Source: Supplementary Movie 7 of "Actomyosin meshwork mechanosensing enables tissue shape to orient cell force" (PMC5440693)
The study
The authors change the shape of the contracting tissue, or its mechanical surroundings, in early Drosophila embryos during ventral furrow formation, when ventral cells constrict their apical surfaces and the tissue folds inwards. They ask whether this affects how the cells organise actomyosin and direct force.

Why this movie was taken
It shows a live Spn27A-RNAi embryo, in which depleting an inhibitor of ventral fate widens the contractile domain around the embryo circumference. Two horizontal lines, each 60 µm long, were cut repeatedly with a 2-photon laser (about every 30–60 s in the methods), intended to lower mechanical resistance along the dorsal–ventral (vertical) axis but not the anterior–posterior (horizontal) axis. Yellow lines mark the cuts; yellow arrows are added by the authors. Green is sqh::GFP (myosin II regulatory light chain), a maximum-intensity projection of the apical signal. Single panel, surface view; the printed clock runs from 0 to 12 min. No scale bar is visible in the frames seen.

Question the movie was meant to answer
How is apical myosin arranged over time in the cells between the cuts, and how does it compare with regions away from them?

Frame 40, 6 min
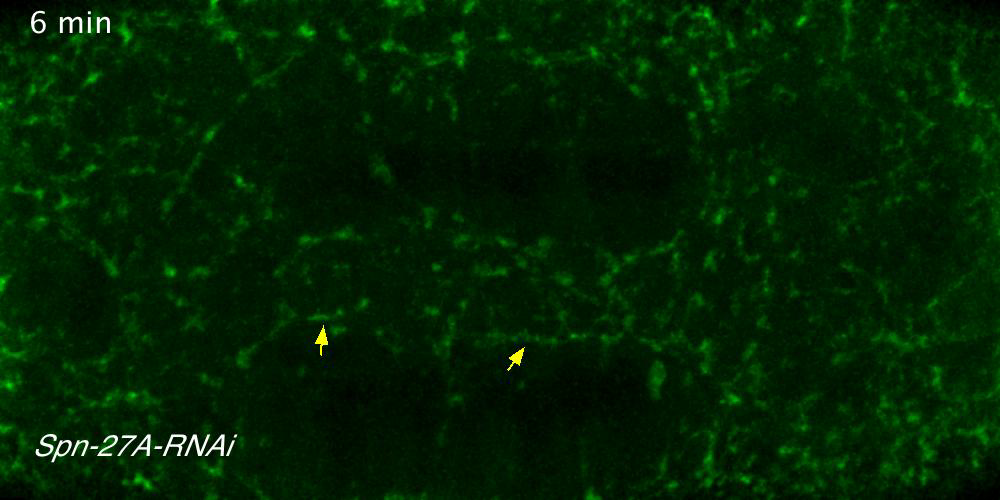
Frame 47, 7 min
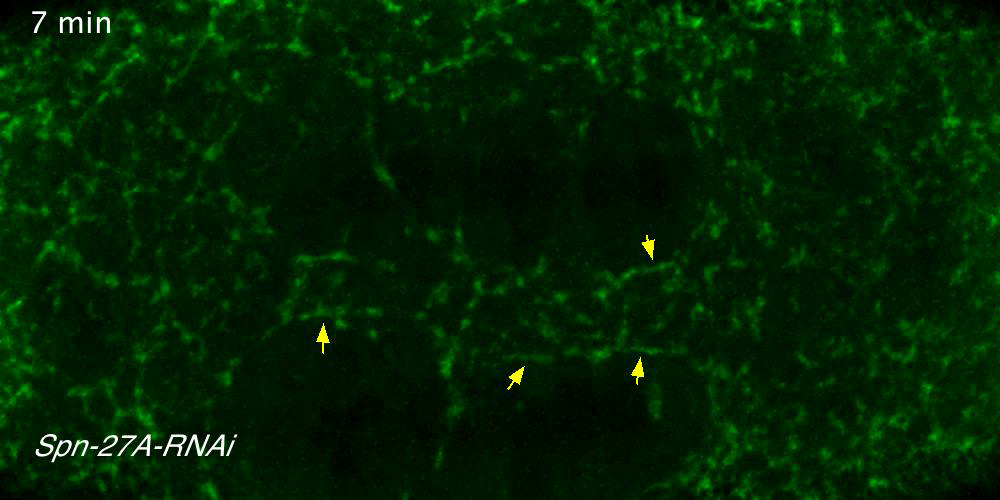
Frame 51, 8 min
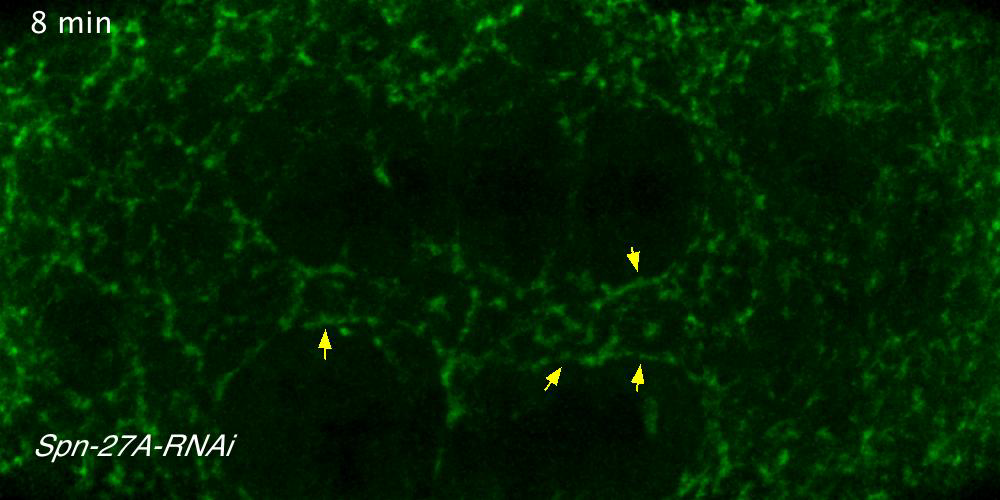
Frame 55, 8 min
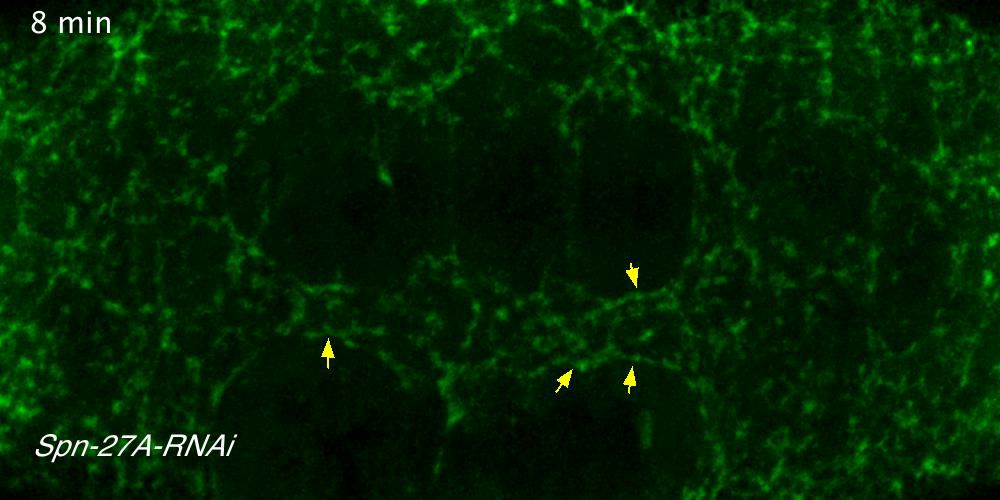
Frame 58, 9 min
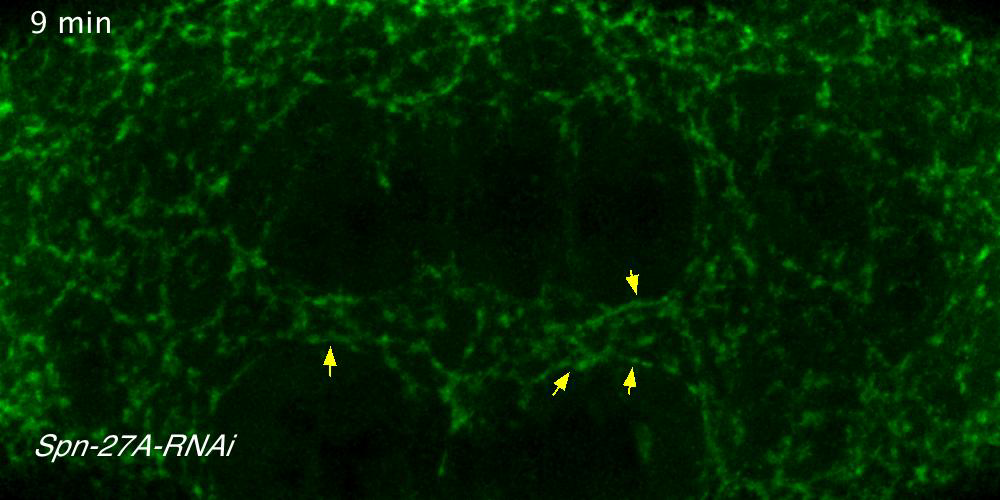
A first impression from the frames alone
Passive squeezing alone could produce the measured anterior–posterior bias, yet the bias stops rising while the strip keeps narrowing. Frames and earlier measurements: from 7 to 12 min the strip's ends narrow to about 45% of their 7 min width, while its length falls about 14%. The orientation index is about 0.18 at 6 min and stays near 0.25–0.3 from 9 to 12 min. Established geometry: an initially random set of line segments carried by a deformation with stretch ratio r has a mean cos2θ of (r−1)/(r+1). With r near 1.9 this is about 0.3, similar to the index. Inference: the cells may not need to sense reduced resistance, because narrowing would rotate and crowd existing strands. Two features do not fit pure passive rotation. Some bias exists before the 7 min reference width, and the index is flat while narrowing continues. Continuous myosin turnover, or an orientation limit set at the margins, could erase the extra alignment. The index is intensity-based, so the numerical match is only suggestive.

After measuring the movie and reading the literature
Squeezing may explain part of myosin alignment
In one fly embryo, the squeezing of a strip of cells between two laser cuts is large enough to line up myosin strands, but local squeezing forecasts the strands' later direction no better overall than assuming no change, so it explains the alignment only in some places and at some times.

Cells between two repeated cuts become a thin strip whose myosin comes to run anterior-posterior. Could squeezing alone do that? In this one embryo it could supply enough, but the stricter test does not favour it: carrying strands with the local flow beat a no-change forecast in 11 of 24 overlapping comparisons, lost in 11 and tied in 2 (counted). A membrane strain map, photobleaching and a second embryo are missing.

The basic numbers hold up. The index is 0.17 at 6 min and 0.22-0.26 from 9 to 12 min; off-strip windows average about zero, sd 0.09-0.11. The ends narrow to 39-46% of their 7 min width. But narrowing clearly continues in only one of three parts, the left, and the flat mean hides different histories: the inner strip rises to 0.27-0.28, the left third to 0.55, and the middle ends near zero. Starting from the existing 6 min bias, the same geometry would overshoot, to roughly 0.39.

The best case for squeezing is 6 to 9 min, when 2 of 3 thirds match: left 0.62 predicted, 0.57 observed; right 0.37, 0.42. The middle, strained almost evenly, fell to -0.03 when 0.15 was predicted. Tile correlations with strain exceed shuffling in 2 of 3 intervals, but the slopes (0.13, 0.30, -0.09) fall below the passive 0.45.

Other departures: after 9 min alignment often falls below the carried value (left 0.45 against 0.75; right 0.20 against 0.47). The myosin pattern is only partly conserved over 2-3 min. Turnover is a possible cause but untested; tracking error is another. Before 6 min the left third reached 0.30 with strain allowing about 0.09, and the right had 0.10 with more strain. A margin cable or tension cue could supply the early bias. Because myosin drives the flow, cause cannot be assigned.

The second cut embryo, Movie 6, repeats the late rise and plateau (1 of 1), not the strain test. Movies 5 and 9 do not settle the order of events.

The paper shows the fibres and cell anisotropy (Fig. 4) but, in what I read, no strain comparison. Its reviewers raised the cell-stretch alternative and the authors argued against it. Compression-driven alignment with relaxation is established in the C. elegans cortex (PMC5117871). What is left is a modest caution from one strip, a new case of a known kind. Paired membrane and myosin tracking with photobleaching would decide it.

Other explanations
1. Network rotation and translation under unequal boundary resistance (authors' model), about 30%. For: left-end bias exceeds strain before 6 min (1 of 3 thirds); Fig. 4b, read by eye, shows mean cell anisotropy near or below 1 until about 7 min in another cut embryo. Against: in control Movie 5 the membrane index rises by frame 15 (0.13) while myosin stays at its 0.17 noise baseline until about frame 21. It too uses rotation along the soft axis, so it is not cleanly separable.
2. Cables at the wound margins, about 20%. For: early bias is in the outer part (margin 0.20-0.22, interior 0.06-0.09, frames 37-48; inner 60% 0.03-0.06). Against: the inner part later reaches 0.27-0.28.
3. Index artefact (edges, blur, masks), about 10% as sole cause. For: values depend on mask; off-strip windows reach -0.19 to 0.19. Against: off-strip mean about 0; left (0.32-0.61) and right (to 0.44) thirds lie outside that range, and fibres are visible.

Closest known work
PMC5117871 (Reymann 2016; opened at passages) is the nearest: in the C. elegans cortex, compression by flow aligns actin, with an equation combining flow-alignment coupling and relaxation time τ 'possibly via turnover'. Same: compression creates order and relaxation limits it. Differs: single-cell cortex, F-actin, fitted model. Left as new here: only a rough strain-versus-orientation measurement for myosin in one multicellular strip after laser cuts.
PMC5440693 (source, opened): same tissue and fibres; proposes mechanosensing.
PMC5673306 (abstract only): random filaments in a cleavage furrow gradually reorient.
PMC3774731 (abstract only): vertex model of ventral furrow; surface constriction.

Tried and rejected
Advecting whole images: larger passive values (interior 0.39 against 0.23 observed, frames 40 to 71), but warping elongates blurred dots (r=1.5: 0.26 against 0.13 re-rendered), so orientations were carried instead.
Loose mask: included dark tissue and the central tail; replaced by half-max mask.
Movie 6 fixed box: too wide (myosin at most 0.12); replaced by tracked band.
Movie 9 as negative control: fixed centre box between vertical cuts is 0.19-0.29 a-p after frame 35, flanks 0.25-0.46; lower but not zero, so it does not separate the rivals.
Movie 5: 0.17 baseline before myosin appears, so onset timing is weak.
First run of the orientation script failed.
My first draft put carrying at about 60%; the 11 of 24 count lowered it.

